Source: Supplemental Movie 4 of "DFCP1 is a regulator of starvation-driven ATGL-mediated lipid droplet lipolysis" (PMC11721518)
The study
The authors ask whether and how DFCP1, a nucleotide-binding protein found on lipid droplets, affects ATGL, the lipase that starts triglyceride breakdown. They use human U2OS cells with DFCP1 knocked out by CRISPR, imaging and biochemistry.

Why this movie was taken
It is part of a photobleaching (FRAP) series on GFP-ATGL. Live DFCP1-knockout cells express GFP-ATGL (yellow) plus BFP-tagged wild-type DFCP1 (left, "DFCP1 WT") or BFP-tagged DFCP1 K193A, a nucleotide-binding mutant (right, "DFCP1 KA"). The BFP and lipid dye channels are not shown. Cells were given oleic acid for 20 h (200 µM in the methods), then starved in EBSS for 4 h ("4hS"). White boxes mark the lipid droplets chosen for bleaching; the methods say bleaching came about 1 min into imaging. Spinning disk confocal, one image every 5 s; printed clock 0 to 900 s. Scale bar 10 µm.

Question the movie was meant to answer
After bleaching, does the GFP-ATGL signal on the boxed lipid droplets change over time, how much and how fast, and do the two cells differ?

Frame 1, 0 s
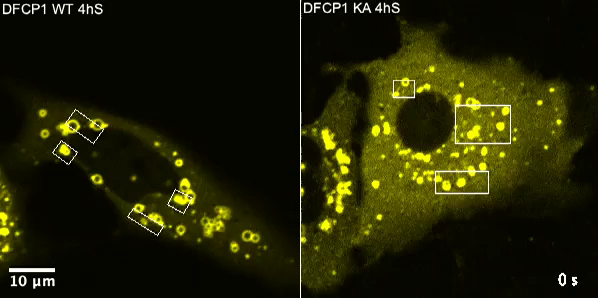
These U2OS cells store oleic acid as triglyceride in lipid droplets, each an oil core wrapped in a phospholipid monolayer. ATGL must sit on that monolayer to cut the first fatty acid from triglyceride, so its arrival and departure can help set the rate of lipolysis, which starved cells draw on for fuel. DFCP1 also binds droplets, and K193A impairs its nucleotide binding. Bleaching will destroy GFP on the boxed droplets, so any returning signal will report unbleached ATGL arriving from the cytoplasm, membranes or other droplets. How fast and how far it returns will show how exchangeable the droplet pool is, but not how active the enzyme is.

Before bleaching, after 4 h of starvation, both cells still hold many droplets coated with GFP-ATGL. In the wild-type cell ATGL outlines many droplets as rings up to about 2–3 µm across, as expected for a surface protein, over a dim cytoplasm. In the K193A cell most droplets look like filled spots, probably because they are small or their signal is saturated, and a much brighter diffuse pool fills the cytoplasm but not the nucleus. That pool could mean weaker ATGL retention on droplets, or simply higher expression or different display scaling. It could also supply more ATGL for recovery.

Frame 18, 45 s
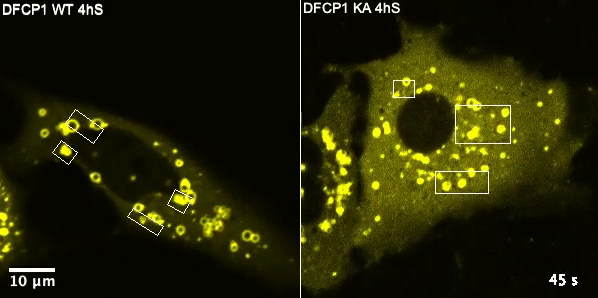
Both cells hold their droplet-bound ATGL steady through these 45 s, and no boxed droplet has lost its signal, so this is still the baseline before bleaching. Droplets in both cells stay coated, and the K193A cell keeps its bright cytoplasmic pool, so repeated imaging alone is not visibly draining GFP. A steady coat does not mean that ATGL is fixed in place: molecules may be leaving and landing at equal rates, and only bleaching can separate that from a static coat. Saturated droplets could also hide small changes.

The larger boxed droplets shift by only a fraction of their own width, while some small droplets in the K193A cell wander a little more, probably through thermal jostling or brief motor and cytoskeletal movement. If the larger droplets stay this still, signal returning to them later is unlikely to be bright neighbours drifting in.

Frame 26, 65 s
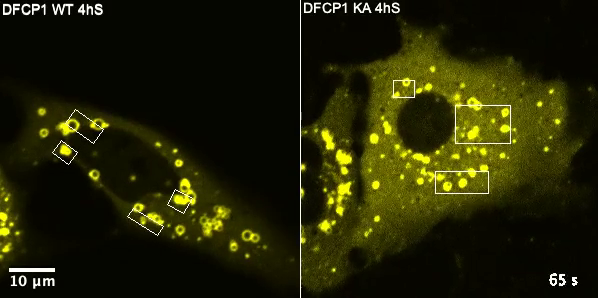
Neither cell has lost ATGL from its boxed droplets by 65 s, so exchange still cannot be measured, although the methods put bleaching at about this time. ATGL still outlines the larger droplets in the wild-type cell and still marks the droplets and cytoplasm of the K193A cell. That cell's diffuse pool around the nucleus also holds its level, so repeated imaging has not measurably drained it and whatever falls later can be put down to the bleach.

The droplets themselves are not fully anchored. In the K193A cell, one larger droplet beside the nucleus slides about 1.4 µm away from its neighbour, roughly two thirds of its width, and another shifts to the edge of its box. Brief motor transport or cytoplasmic flow could cause this. It qualifies my earlier remark about stillness: even larger droplets can move enough to cross a box edge, so recovery must be followed droplet by droplet.

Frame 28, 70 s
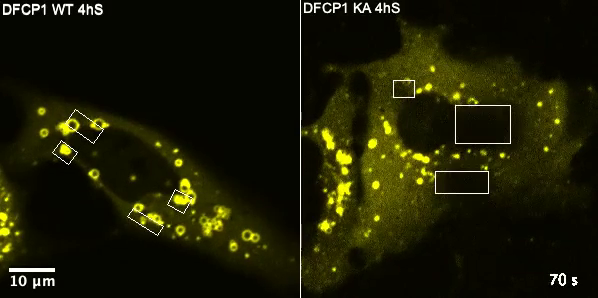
Bleaching has now destroyed the GFP on the boxed droplets of the K193A cell. The droplets and ATGL are presumably still there, but that ATGL is dark, so 65–70 s becomes this cell's zero point for recovery. The wild-type cell still has its ATGL coats and is not yet bleached, so the two cells will need separate start times.

In the K193A cell, the diffuse ATGL also darkens several micrometres beyond the boxes, while cytoplasm on the far side of the nucleus and the neighbouring cell stay bright. Bleached and bright molecules probably mixed by diffusion during the bleach, although stray laser light could add to this. Much of the nearby supply for recovery is therefore depleted. Droplets between the two larger boxes remain bright, though some look dimmer, which suggests that droplet-bound ATGL exchanges more slowly than the diffuse pool moves. Droplets cut by a box edge keep only dim remnants outside it, possibly through ATGL mixing around their surface.

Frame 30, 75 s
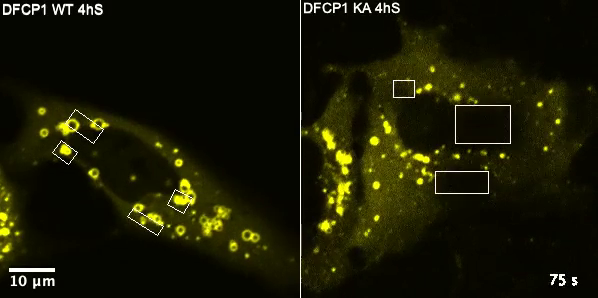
The K193A cell is still losing diffuse ATGL fluorescence, and the boxed droplets show no return, so the bleach probably continued between these frames. The cytoplasmic pool dims further all around the nucleus, most near the boxes. Mixing alone would redistribute fluorescence and brighten the boxes, but they stay dark, so bright ATGL probably diffused into the laser-lit areas and was bleached there. I would therefore move this cell's zero point from 65–70 s to about 75 s or later.

The bleach also acts as a loss test for unboxed droplets. Most larger ones stay bright while the cytoplasm around them fades, supporting slower exchange of droplet-bound ATGL, although saturation could hide modest losses. Several small droplets between the larger boxes dim, perhaps through faster turnover of their ATGL, stray laser light or a focus shift.

The wild-type cell keeps its ATGL coats and is still unbleached.

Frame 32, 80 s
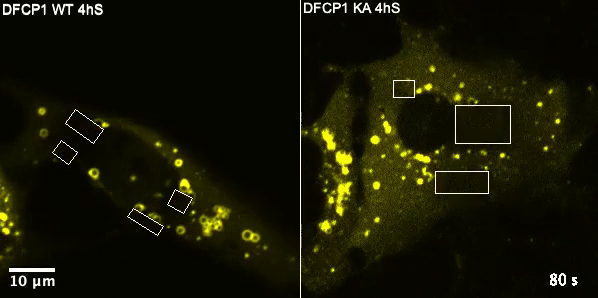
Bleaching has now reached the wild-type cell: ATGL on its boxed droplets goes dark between 75 and 80 s, making 80 s its first post-bleach point. Several droplets cut by a box edge keep a bright arc of ATGL outside it, so ATGL has not fully mixed around those monolayers within these few seconds. The cluster just outside the upper box also vanishes and an unboxed ring nearby dims by about half, probably because laser light spilled past that edge.

The loss reaches well beyond the boxes. Cytoplasm throughout the wild-type cell dims, and the separate neighbouring cell loses about a third of its ATGL signal in the same step. ATGL cannot diffuse between cells, so stray laser light or a focus or detection change must contribute, and wild-type brightness before and after the bleach should not be compared at face value. The nearby bright supply for recovery is smaller in any case.

In the K193A cell, diffuse ATGL is spreading back into the boxes while cytoplasm on the far side of the nucleus keeps falling. Its boxed droplets remain dark, so this is probably diffusion of the mobile pool after the bleach ended, not droplet rebinding. That supports a zero point near 75 s.

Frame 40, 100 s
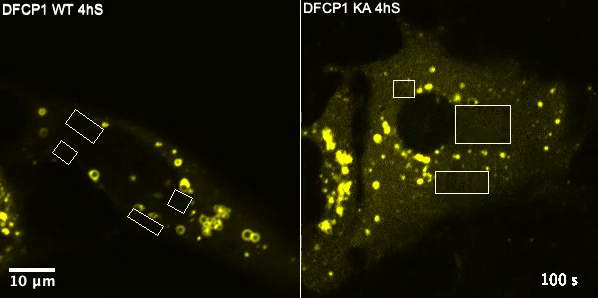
In both cells, the boxed droplets stay dark: 20 s after the wild-type bleach and about 25 s after the K193A bleach, no ATGL coat has visibly returned. Exchange onto droplets therefore looks slow on this timescale, though a faint return could be hidden at this display contrast.

The diffuse pool behaves differently. In the K193A cell, cytoplasm within the two larger boxes has already regained about half of the level of the cytoplasm beyond the nucleus, while that distant side dims, so the gradient flattens as mobile ATGL spreads in. Bright ATGL is thus reaching the bleached droplets without visibly accumulating on them, suggesting that landing, or vacating of sites held by dark ATGL, is limiting. In the wild-type cell, the cytoplasmic strip along the nucleus fades, probably through similar mixing, leaving a dimmer supply.

The wild-type edge arcs do not behave alike. At the lower box they persist, only slightly dimmer, but the arc at the upper box has largely faded by 85–90 s. The upper arc may have spread around its monolayer or been caught by the end of the bleach, so slow movement around the monolayer cannot be assumed for every droplet. It is too early to say the cells differ.

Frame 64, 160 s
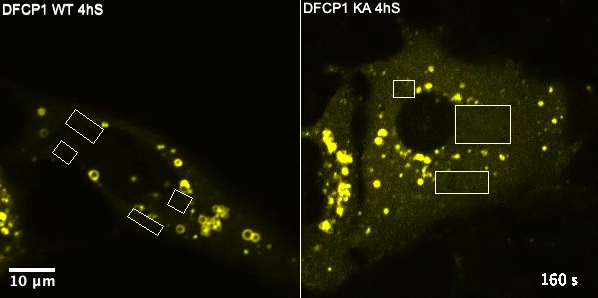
The ATGL coats on the boxed droplets have still not visibly returned, about 80 s after the wild-type bleach and 85 s after the K193A bleach. In the K193A cell, diffuse ATGL inside the large box has climbed to about four fifths of the level just outside it, although the far side of the nucleus is still brighter, so unbleached ATGL is present around those dark droplets. This strengthens the case that exchange at the droplet surface, not delivery through the cytoplasm, is limiting there. The wild-type cytoplasm is about half as bright or less on this display, so shorter supply could add to its lack of recovery. Its lower box-edge arcs persist, arguing against fast spread around those monolayers, though they may belong to neighbouring droplets.

Droplets keep moving. Beside the K193A nucleus, one droplet closes up against its neighbour; both outlines remain distinct, so this is contact, not visible fusion. A smaller droplet barely moves, then travels about 2 µm between 155 and 160 s, a burst that suggests motor transport. Unboxed coats remain bright, so no difference in exchange between the cells is evident yet.

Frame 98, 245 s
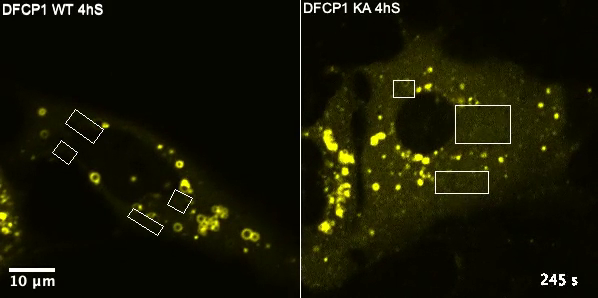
ATGL still has not visibly returned to the boxed droplets, about 165 s after bleaching in the wild-type cell and 170 s in the K193A cell. In the K193A cell, bright diffuse ATGL already fills the boxes almost evenly, so the droplets sit in available enzyme without visibly gaining a coat. This makes slow exchange at the monolayer, probably slow release of dark ATGL, more likely. The wild-type cell still has little bright cytoplasmic supply. Its unboxed ring that dimmed during bleaching stays dim, favouring stray bleaching without replenishment over a brief focus shift. No difference between the cells is visible, though slight recovery could be hidden.

Droplet transport continues. The small K193A droplet that moved earlier makes two jumps of roughly 2–3 µm toward the perinuclear region, pauses between them, then stays near a larger droplet, stop-and-go motion typical of motors on microtubules. The touching pair turns and packs closer, but stays elongated rather than rounding up, so fusion is not shown.

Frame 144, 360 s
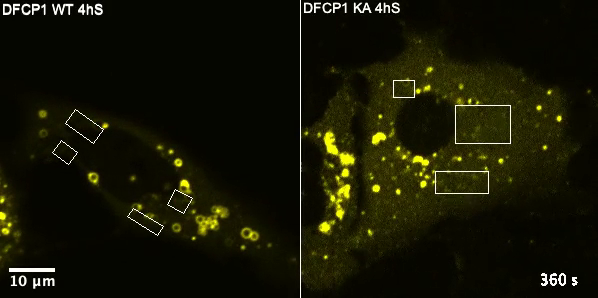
ATGL is starting to return to a few bleached droplets in the K193A cell, about 285 s after its bleach. Faint specks, first detectable near 300 s, now stand out from the diffuse pool inside the two larger boxes and keep their places, but they remain far dimmer than unboxed droplets. They could still include small dim structures drifting in, so I would call the assignment to droplets tentative. If it is recovery, it lags minutes behind the refilling of the cytoplasm, which fits slow exchange at the monolayer.

The wild-type cell shows the first hint of the same at about 280 s: a hazy patch in its small box at the opposite edge of the nucleus, and a very faint ring outlining the droplet cut by the upper box. Both are too weak to call recovery yet. Its stray-bleached ring stays dim. Its dimmer cytoplasmic ATGL would make recovery harder to see, so this is not evidence that the mutation speeds exchange.

Unboxed coats stay bright in both cells. The touching K193A pair keeps turning and now looks more compact, but rotation or saturation could hide the boundary, so fusion remains unproven.

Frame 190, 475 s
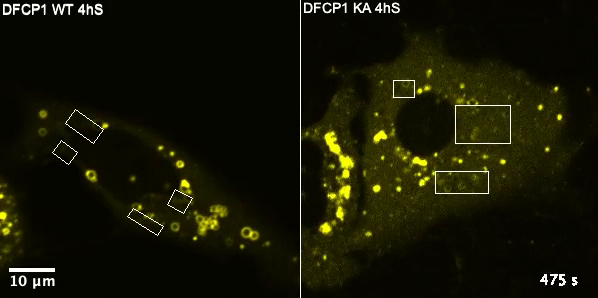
ATGL is now returning to some bleached droplets in the K193A cell, about 400 s after its bleach. The earlier specks have resolved into faint rings in the small box at the nuclear rim and in the lower box, as expected if bright ATGL is rebuilding coats around oil cores. This makes my tentative recovery much more likely, although a slight focus change could sharpen the rings. They emerge gradually over roughly 1–2 min and stay far dimmer than most unboxed coats, so recovery is slow and partial. With bright cytoplasmic ATGL around them for minutes, the slow step is probably swapping dark for bright molecules at the monolayer.

The wild-type cell is recovering too, at about 395 s. A dim band with a fainter upright limb appears in the small box at the opposite edge of the nucleus, and the droplet at the corner of the upper box shows a faint ring on both its boxed and unboxed sides. Bright unbleached droplets touch the first of these, so direct transfer or overlap could add to cytoplasmic exchange there. Return in both cells means that slow exchange does not depend on the mutation; which cell is faster cannot be judged with unequal supply.

The touching K193A pair changes between bent and elongated shapes rather than rounding up, so its compact look at 360 s was probably rotation, not fusion.

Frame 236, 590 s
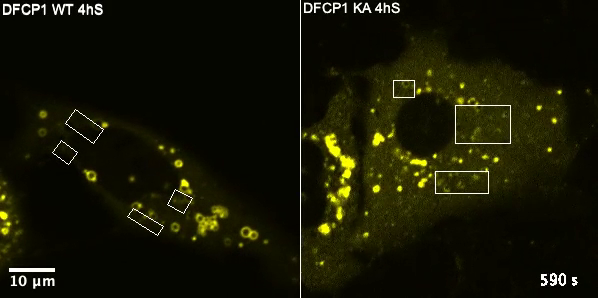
Bleached droplets in both cells keep regaining ATGL, but very slowly. About 515 s after the K193A bleach, specks and partial rings stand out a little more inside the large box, and faint coats persist in the lower box. None approaches the brightness of most unboxed droplets. Bright cytoplasmic ATGL has surrounded these droplets for minutes, so the shallow rise fits a mostly stable coat in which only a minority of molecules has visibly exchanged. Persistence of the faint coats makes a passing focus change a weaker explanation than before.

In the wild-type cell, about 510 s after bleaching, the band in the small box at the far nuclear edge brightens and the upper-corner ring persists, while the other small box holds only a haze. Its stray-bleached ring stays dim. ATGL thus exchanges in the wild-type cell as well, unevenly from box to box, and the cells differ in degree at most.

Beside the K193A nucleus, a short curved ATGL-positive structure about 2 µm long, recognisable since about 205–230 s, brightens slightly and persists. It could be part of a droplet coat tilted into focus or a membrane patch; this marker alone cannot say.

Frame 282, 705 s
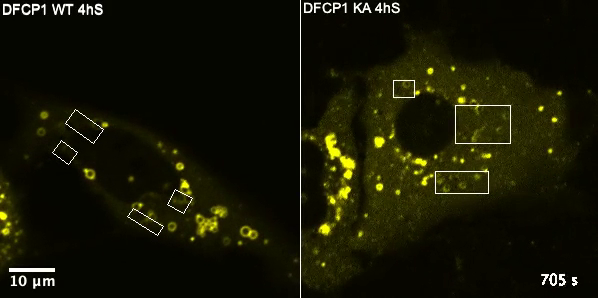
ATGL is still exchanging only slowly onto the bleached droplets. About 630 s after the K193A bleach, faint rings persist in the small box and are a little clearer in the lower box, yet they remain far dimmer than most unboxed coats. In the large box the returning signal now includes thin curved strands as well as specks. These could be partial coats of adjoining droplets or ATGL on nearby membrane, so not all signal there can be counted as droplet recovery.

The wild-type cell continues its own return at about 625 s. The band and upright limb in its far small box now outline what look like the coats of touching droplets, and the upper-corner ring is a little brighter. Signal also grows along the edge of the lower box, but part of that is an unbleached or half-bleached droplet shifting in. Its stray-bleached ring remains dimmer than its neighbour. The cells' difference still cannot be assigned to nucleotide binding.

The touching K193A pair becomes compact and nearly round by 705 s. Fusion is possible, but one droplet turning above the other would look the same, as its earlier re-elongation showed. A nearby unboxed droplet intermittently resolves as a ring, so at least some "filled" K193A spots are surface coats.

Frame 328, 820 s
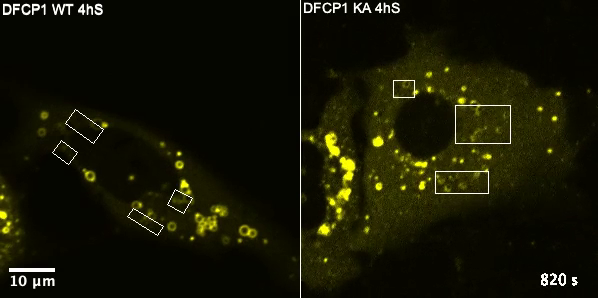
Recovery on the bleached K193A droplets is shallow but continues: about 745 s after the bleach, faint ATGL rings persist in the small and lower boxes, and signal in the two larger boxes is only slightly above that at 705 s. A change in image sharpness near 750 s, probably from video encoding, accounts for some of that gain. The diffuse pool around them has not dimmed, so fading supply is not what keeps the rise small. Most of the original coat therefore has not visibly exchanged over 12 min, and the remaining dark ATGL may turn over far more slowly.

At about 740 s after its bleach, the wild-type cell keeps gaining: the outlined coats in its far small box are now clear, the upper-corner ring is complete though dim, and the other small box holds a faint patch. Its stray-bleached ring stays dim. Both cells are thus refilling slowly, and any difference in rate remains unassigned.

The touching K193A pair stays mostly compact, bulging briefly around 760 s; fusion is more plausible but unproven. A small droplet nearby jumps about 2 µm in the last 20 s after barely moving, again suggesting motor transport.

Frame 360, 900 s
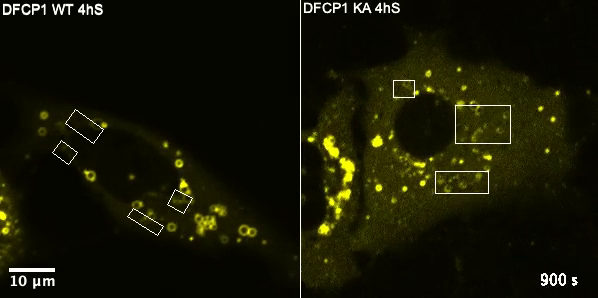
ATGL recovery ends slow and incomplete, but it has not stopped. About 825 s after bleaching, the dim coats and specks in the lower and large boxes of the K193A cell are still brightening slightly, far below most unboxed droplets. The small-box ring blurs from about 870 s, more likely through a tilt or focus shift than ATGL loss. With bright cytoplasmic enzyme around them, these droplets probably hold most of their ATGL for longer than this movie, with a minority exchanging over minutes.

About 820 s after its bleach, the wild-type cell shows dim but distinct coats in the small box at the far nuclear edge and a ring at the upper-box corner, with only a faint patch in its other small box. Its stray-bleached ring stays dim. One cell per condition, with unequal bright supply, cannot show that nucleotide binding sets the rate.

Droplet transport continues: a small K193A droplet slides past its neighbour after 835 s and travels roughly 10 µm toward the perinuclear droplets by 855 s, covering about 5 µm in one 5 s step, a motor-like speed of about 1 µm/s, before stopping near another droplet. The touching pair stays compact but irregular, so fusion remains unproven.

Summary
ATGL must reach a droplet's monolayer to start triglyceride breakdown, so its turnover there affects how quickly cells can adjust lipolysis. Before bleaching, ATGL coated droplets in both starved cells, and the K193A cell also held a much brighter diffuse pool. Bleaching darkened the boxed K193A droplets at 65–75 s and the wild-type droplets by 80 s, also depleting nearby ATGL. In the wild-type step even a separate neighbouring cell lost about a third of its signal, so stray light or a focus or detection change affected that whole field.

In the K193A cell, diffuse ATGL refilled the boxes within minutes, half of it in about 20–25 s, yet the droplets stayed dark. Faint specks appeared from about 300 s, became dim rings by 475 s, and kept brightening slowly to 900 s without a plateau. The wild-type cell also recovered: dim coats emerged in one small box and at the upper-box corner from about 360–475 s and rose to the end. ATGL therefore behaves as at least two pools: a mobile diffuse one and a droplet-bound one exchanging over many minutes. In the K193A cell, exchange at the droplet surface, probably slow release of dark ATGL, appears limiting. Droplets persisted and some travelled several micrometres.

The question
The movie answers this partly. Droplet-bound ATGL recovers slowly and incompletely in both cells. The K193A boxes are dark at 75 s, contain diffuse signal but no clear coats at 160 s, and show dim coats at 590 and 900 s; the wild-type boxes are dark at 80 s and show dim coats in some places by 475 s and more clearly at 900 s. By the end, structured signal above the diffuse level is very roughly 10–30% of its starting value in the K193A boxes and 5–15% in the fully bleached wild-type boxes and corner ring. These figures overestimate recovery, because the starting droplets are saturated, and unequally so in the two cells. No half-time can be given because neither curve levels off.

Recovery looks somewhat greater in K193A, but that cell has a diffuse pool two or more times brighter after bleaching, and the wild-type boxes differ among themselves. The paper's companion starved movie shows the same pairing: the knockout cell with the brighter diffuse pool regains rings, by about 160 s, while the dimmer control cell barely recovers. One cell per condition cannot assign the difference to DFCP1's nucleotide binding. In other cells K193A itself binds droplets poorly (PMC9881219), so a real effect could also come from lost DFCP1 on droplets.

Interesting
First, ATGL may spread slowly around some single droplets. Bright arcs at the lower wild-type box outlasted the bleach for minutes, but the arc at the upper box faded within about 10 s and a faint ring later rose on both its sides. This could reflect different diffusion within monolayers, late bleaching, or neighbouring droplets mistaken for arcs. Confidence is low; half-bleaching isolated large droplets with a lipid dye and z-stacks would test it.

Second, droplets within one cell may differ in ATGL exchange. Some droplets regained faint coats while others did not, in both cells: of the two small wild-type boxes, one recovered about three times more than the other. Size, surface proteins or contact with unbleached droplets could matter, but stray light and focus are alternatives. Confidence is low; single-droplet FRAP sorted by size and perilipin content, at matched ATGL expression, would help.

Third, some small K193A droplets moved in bursts, including a 10 µm run toward the perinuclear droplets between 835 and 855 s, at up to about 1 µm/s. Motor transport is likely. Faster three-dimensional tracking with labelled microtubules, before and after nocodazole, would test this.

